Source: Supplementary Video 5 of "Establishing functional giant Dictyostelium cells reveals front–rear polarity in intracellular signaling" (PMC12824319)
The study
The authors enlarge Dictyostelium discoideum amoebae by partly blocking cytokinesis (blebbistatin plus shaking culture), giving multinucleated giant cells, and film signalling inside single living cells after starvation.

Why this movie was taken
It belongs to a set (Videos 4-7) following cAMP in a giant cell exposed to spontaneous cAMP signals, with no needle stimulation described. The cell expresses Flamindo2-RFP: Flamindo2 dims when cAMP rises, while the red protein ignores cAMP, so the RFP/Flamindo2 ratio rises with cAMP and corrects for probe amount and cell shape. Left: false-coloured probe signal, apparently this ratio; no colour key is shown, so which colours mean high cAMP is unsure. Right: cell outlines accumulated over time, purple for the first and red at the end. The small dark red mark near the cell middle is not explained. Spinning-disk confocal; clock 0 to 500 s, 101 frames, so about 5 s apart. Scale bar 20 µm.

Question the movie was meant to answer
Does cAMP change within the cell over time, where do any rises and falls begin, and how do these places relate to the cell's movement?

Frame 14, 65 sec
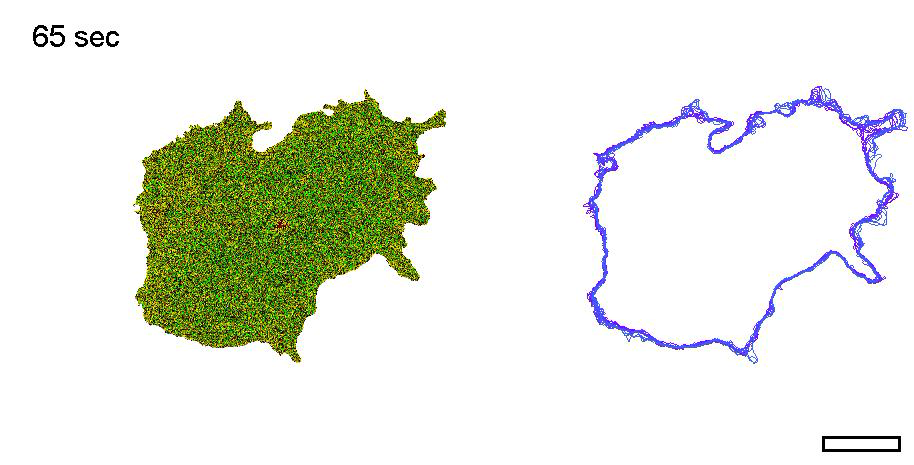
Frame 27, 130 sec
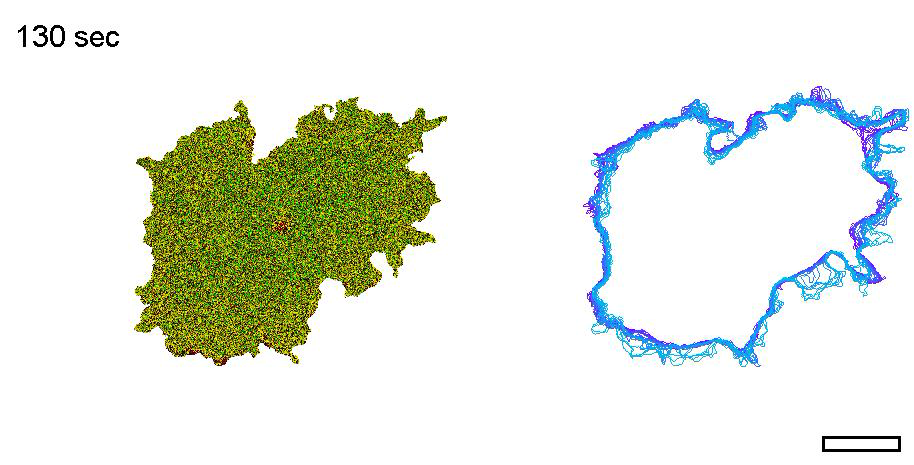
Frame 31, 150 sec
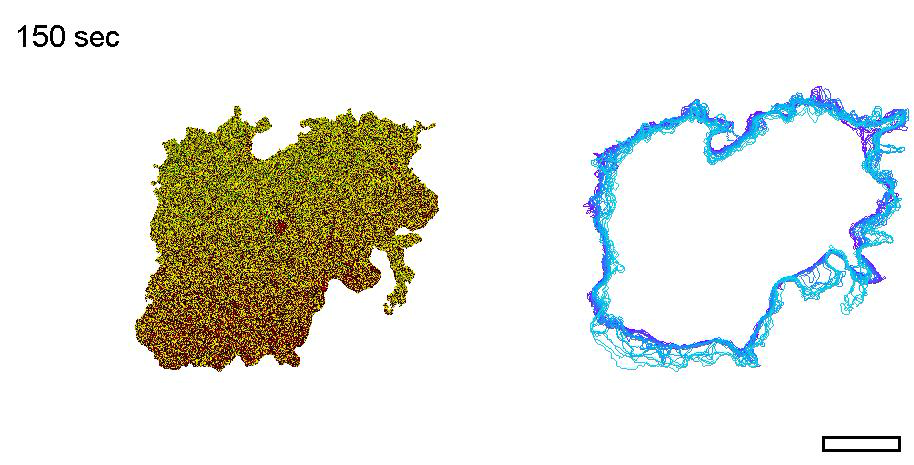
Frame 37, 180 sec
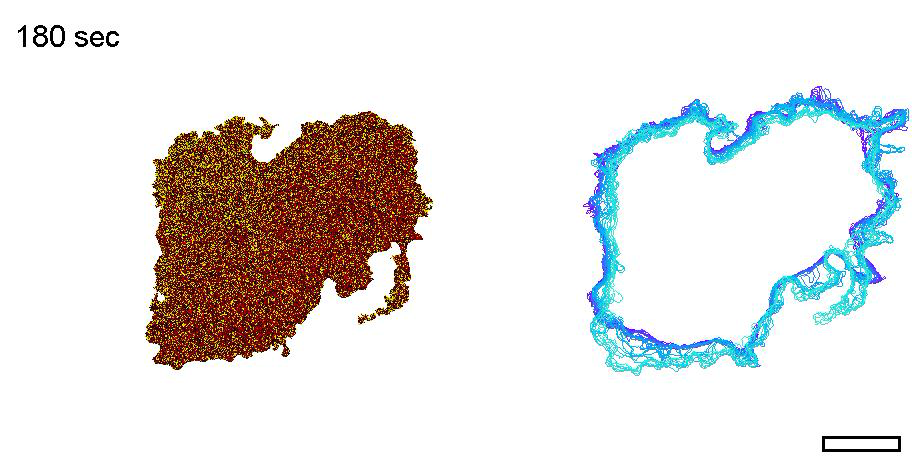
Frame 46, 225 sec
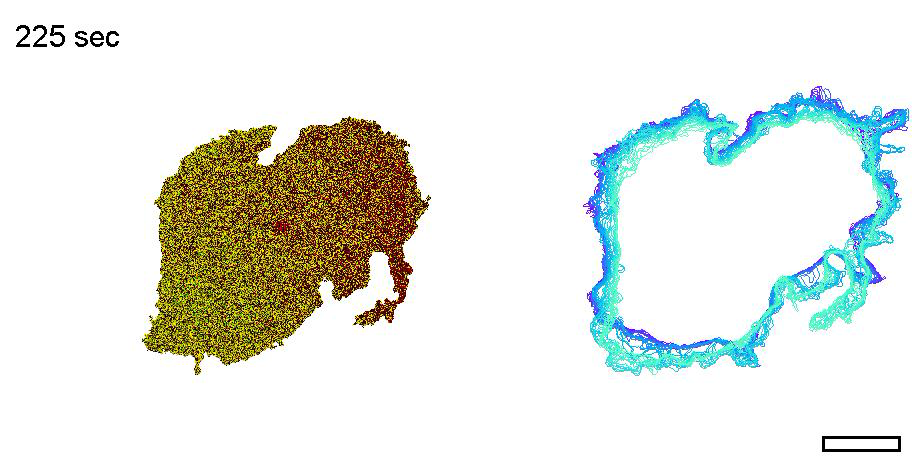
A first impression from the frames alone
CAMP rises as a directional front inside one continuous cytoplasm. Seen: the ratio climbs first along the lower margin (weak from about 115-130 s, clear at 140-150 s). It passes the middle by 155-160 s and reaches the notch-flank corner last, a delay of about 20-25 s, while the arm side catches up. Established: cAMP is often treated as well mixed within a small cell, and relay waves between cells travel at a few micrometres per second. Inference: cAMP is made or cleared locally and is not equalised quickly across about 70-80 µm. The cause could be an external wave switching on ACA in sequence, a self-propagating internal/external relay along one membrane, or slow cytosolic diffusion. The broad stretch of margin that starts the rise fits an incoming external front better than a point source.

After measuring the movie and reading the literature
CAMP rise sweeps across one giant amoeba
In 4 of 4 recorded pulses of a single giant amoeba, the messenger cAMP rises first along the lower side and 16 to 23 seconds later near the opposite side, a real directional sweep that the authors already measured and reported; what drives it is untested.

What could not be tested comes first: cAMP outside the cell was not imaged, there was no perfusion, and no movie of an insensitive probe exists. The cause is therefore inferred throughout.

What is seen is solid. In this movie the lower margin reaches half-rise near 147 s, mid-cell near 156 s and the corner between the notch and left flank near 170 s. Position explains 71% of the timing, against at most 10% after shuffling; apparent speed is 2.2 µm/s. The sweep recurs in 4 of 4 pulses, but all four come from one cell. A second cell (Video 3) also rises from one side by eye. The needle recording (Video 9) rises from more than one side, so a single clean front is not universal.

The rise is a tilted ramp rather than a sharp front. Low levels sweep at 3.7 µm/s and high levels at 2.0 (this pulse only), and the far side climbs more slowly in 3 of 4 pulses.

I lean to an outside wave switching on synthesis in sequence, incompletely levelled inside the cell (about 50%). In the one pulse whose neighbours are shown, a fragment below the cell reddens before those above, and in the needle data the stimulated side leads. Two results go against it. My sequential-source model always makes the far rise steeper, while 3 of 4 pulses show it slower; and at 2.2 µm/s no run gave a 20 s delay, whereas a slower outside wave did. Synthesis at one margin followed by slow diffusion fits the broadening (about 30%) but predicts a much weaker far end than the colours suggest. A relay along the cell's own membrane is not excluded. The first reader's claim that cAMP is not quickly equalised is supported; its favoured external front is plausible, not shown.

The finding is not new. The source paper reports front-to-rear cAMP propagation, and Supplementary Fig. 11b maps this very pulse, with half-times of about 146-160 s and slope -3.11 against my -2.8. The text gives about 3 µm/s and apparent diffusion near 60 µm2/s from other cells and proposes buffering and excitability. Slow cAMP movement is known in mammalian cells. What remains is a caution from one cell: because the ramp has no fixed shape, one speed or diffusion coefficient does not identify the mechanism. I viewed Supplementary Figs. 10 and 11 and Fig. 4; Figs. 2 and 3, on another cell, were read as text only.

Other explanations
1) Synthesis at the leading margin followed by slow cytosolic diffusion (about 30%). FOR: slower far rise in 3 of 4 pulses; model D = 30, clearance 0.03/s gives lag 22 s and k ratio 1.11. AGAINST: the same run gives a far amplitude of 0.37 of the near end; read from the plot, the late upper-left region still rises about three quarters as much as the lower margin, and mid-cell rises more (colour score is non-linear, so weak). D = 136 or more gives lags below 8 s.
2) Self-propagating relay along this cell's own membrane or an excitable internal process, as the authors suggest (about 17%). FOR: repeated direction and similar apparent speed. AGAINST: does not by itself predict neighbours below leading and above following (1 pulse). No measurement here separates it from an outside wave.
3) Artefact of drift, focus, thickness, probe amount or display (about 3%). AGAINST: ratio image, rise and fall differ in direction, repeats in 4 of 4 pulses. Not excluded by an insensitive-probe control.

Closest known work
Nearest: PMC12824319, opened, the source: same cell, movie, half-time map and direction. Left as new: only the whole-cell extent of the map, the threshold-dependent speed (1 pulse) and the neighbour order (1 pulse, in their figure but not discussed in the text I read). PMC4726171, opened (passages): a labelled cAMP moves much more slowly than free diffusion in mammalian cells, partly through PKA; no travelling rise, not Dictyostelium. PMC6345914, opened (passages): Flamindo2 oscillations of 5.6 min among normal cells in early aggregation; between cells, not within one. PMC4938087, opened (passages): population wave speed exists in a figure I did not view. Search listings only: PMC6478855 (cAMP waves in multicellular stages), PMC8942472 (cortical waves in electrofused giant cells).

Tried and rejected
Chance order: rejected in 4 of 4 pulses by shuffles. Fixed pattern: made unlikely because rise and fall directions differ, by 78, 89 and 114 deg in Videos 5-7 but only 26 deg in Video 4, so this check is weak for pulse 1. Margin before interior: no effect in 3 of 4 pulses (residual correlation with depth -0.04, 0.00, 0.05), but 0.37 in Video 4, where deeper blocks lag; inconclusive, with no positive control and thin margins excluded. Fast mixing: at D = 300 and clearance 0.03/s model lags are at most 3.9 s, but D = 300 with clearance 0.3/s and a 1 µm/s outside wave gives 13 s, so high D alone is not ruled out if clearance is fast. Model is 1D with chosen source shape and a coarse scan.

